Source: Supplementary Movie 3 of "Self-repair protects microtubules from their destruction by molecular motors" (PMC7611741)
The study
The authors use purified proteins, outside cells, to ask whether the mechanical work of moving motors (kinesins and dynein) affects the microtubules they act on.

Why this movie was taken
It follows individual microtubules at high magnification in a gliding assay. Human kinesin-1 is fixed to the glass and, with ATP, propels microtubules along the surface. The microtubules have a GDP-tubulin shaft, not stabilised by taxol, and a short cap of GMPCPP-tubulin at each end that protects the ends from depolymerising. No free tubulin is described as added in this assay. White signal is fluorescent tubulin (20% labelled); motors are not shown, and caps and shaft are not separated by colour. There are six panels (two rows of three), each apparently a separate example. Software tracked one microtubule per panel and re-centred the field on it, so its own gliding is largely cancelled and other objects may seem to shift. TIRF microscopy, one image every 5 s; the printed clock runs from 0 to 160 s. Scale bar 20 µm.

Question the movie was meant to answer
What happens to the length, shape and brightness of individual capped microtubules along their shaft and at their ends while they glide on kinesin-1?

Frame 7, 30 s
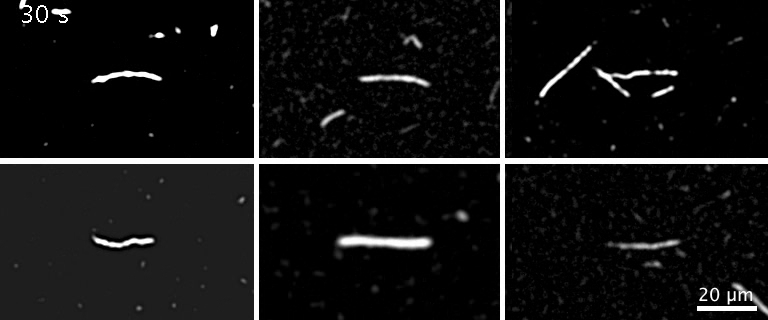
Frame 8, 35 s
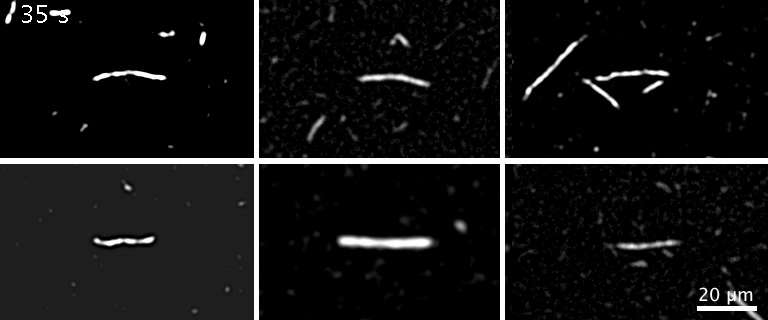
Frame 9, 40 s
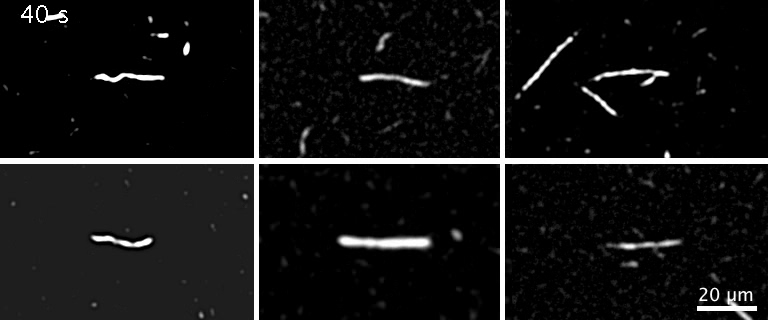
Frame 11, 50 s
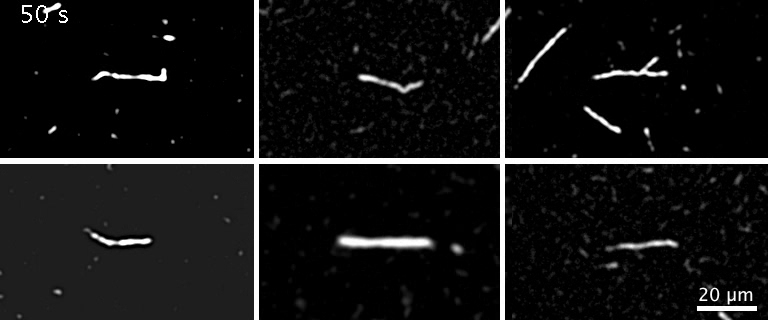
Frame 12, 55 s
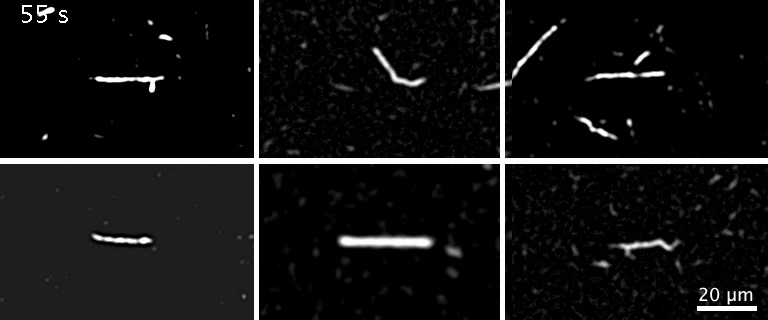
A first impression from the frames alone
A dim site that travels with the gliding shaft marks where it later breaks. The frames show a notch at nearly the same distance behind the leader at 30, 45, 55, 90, 100 and 105 s, although the shaft moves many micrometres over the glass and other microtubules cross it. At 125 s the first resolved gap spans this site. Random flicker or a fixed feature of the glass should not stay at one lattice position and then coincide with the break. I infer a pre-existing or growing lattice defect. A sparsely labelled stretch that happens to be weak is the main alternative, since only 20% of tubulin is labelled.

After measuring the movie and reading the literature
Dim spot travels with microtubule, foretells its break
A dim patch stays at one place on a microtubule gliding over motor proteins for nearly two minutes, and the filament later breaks there; the source paper already states that most breaks follow such local dimming.

What is missing comes first: there is no gliding, non-breaking shaft at this magnification without free tubulin, no raw intensity, and no second-colour tubulin on these filaments. The cause of the dim site is therefore untested.

What is seen is solid for the upper-right microtubule. A mark on the microtubule should travel with it while the glass stays behind. The notch lies 9.0 µm behind the right end in frames ending 20 s before the break, at 0.43 of the shaft median, against 0.89 for the next minimum. It is the lowest nearby point in 19 of 25 frames, from about 10-15 s on, though it flickers and nearly vanishes in two. The background moves several micrometres per frame. The first gap is centred 9.5 µm behind the end.

The same match, within about 1 µm, holds in five of six panels, rare for random sites (P 0.0015 even within mid-shaft). Other analysis settings give four to six of six; the first half of the early frames gives four; only three panels are individually firm. Lower-right misses. Four of the five matches deepen over the last 15 s, but the upper-right does not.

Lost tubulin is the best reading. In Movie 4, one shaft is uniform, then dims at one site over about a minute, bends and breaks there; poor labelling cannot appear like that. Two surviving Movie 10 shafts have no inner notch, a coarse control in another assay. Against this, Movie 7's deepest mid-shaft dim patch never broke, and Supplementary Fig. 6 warns that sparse labelling makes brightness uneven and that dimming need not track lost material. For the upper-right case, an old defect, damage before the clip and sparse label all remain open.

The finding is already in the source paper: most breaks in both assays follow a local loss of fluorescence, hypothesised to be dimer loss, citing Fig. 1E, which contains this very microtubule, and Fig. 2K. Fig. 5 shows tubulin entering gliding shafts. What I did not find there is a test of whether early dim sites predict break positions. The caption puts bending before weakening; in this one microtubule the notch is present before the arrowed bend, and its change afterwards is not significant, though earlier contacts are not excluded. Later work links breaks to high curvature. What is left as new is a small measurement on six selected microtubules.

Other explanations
1) Static low-label patch coinciding with the break by chance: about 25% for UR. For: Movie 7 has stable patches for 350 s; its deepest mid-shaft patch (x about 330 px, 0.55) did not become the break, which opened near x 390-415 close to a shallower patch (408 px, 0.7-0.8); Supplementary Fig. 6; no deepening in UR. Against: 5-of-6 coincidence; UR's notch is far deeper than its next minimum (0.43 vs 0.89); 2 of 2 surviving Movie 10 shafts have no inner notch, though coarse.
2) Collision or bending damage (caption order, arrow at 45 s): about 10% as origin in UR. Against: notch/flank 0.47, 0.56 at frames 3, 4 and 0.17-0.49 at frames 6-9; change after the bend not significant (p 0.14). Earlier contacts not excluded.
3) Glass feature, uneven light or tracking artefact: under 3%; shaft moves several µm per frame and sites differ by panel.
4) Height or focus fluctuation at a weak hinge: about 10% as contributor; would explain flicker in frames 5, 17, 24. Untested.
5) End-to-end annealing joint: a possible pre-existing defect. Untested.

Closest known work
PMC7611741 (source; opened) is the nearest: same microtubule, same claim of local dimming before most breaks, read as dimer loss. Left as new: only the lattice-coordinate measurement (5 of 6 panels, 3 firm) and, in one microtubule, the dim site being present before the arrowed bend.
PMC13159159 (passages opened): kinesin-driven buckling breaks microtubules, typically at high curvature. Same failure; predictor is curvature, not dimness.
PMC13345139 (passages opened): CLASP2 repairs kinesin-1 damage; same damage-then-break idea, no dim-site prediction in the passages read.
PMC5576077 (passages opened): lattice gaps detected by tubulin incorporation; no gliding break in the passages read.
PMC5175155 (abstract only): gliding kinesin-1 splits microtubules lengthwise; different damage.

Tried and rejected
Automatic tracing through crossings gave wrong ends; such frames were dropped. First gap finder failed on wide gaps; gaps were taken from labelled fragments. Rank test with a minimum filter cannot go below about 0.1 per panel, so its p of about 0.02 is conservative. Background tracking failed in LM and LR. Movie 4 lower-middle trace failed. Claim of 5 of 6 as firm was narrowed after resampling and half-data tests. Movie 10 gave only a coarse control: two shafts of 36 and 47 px, other assay, free tubulin present.

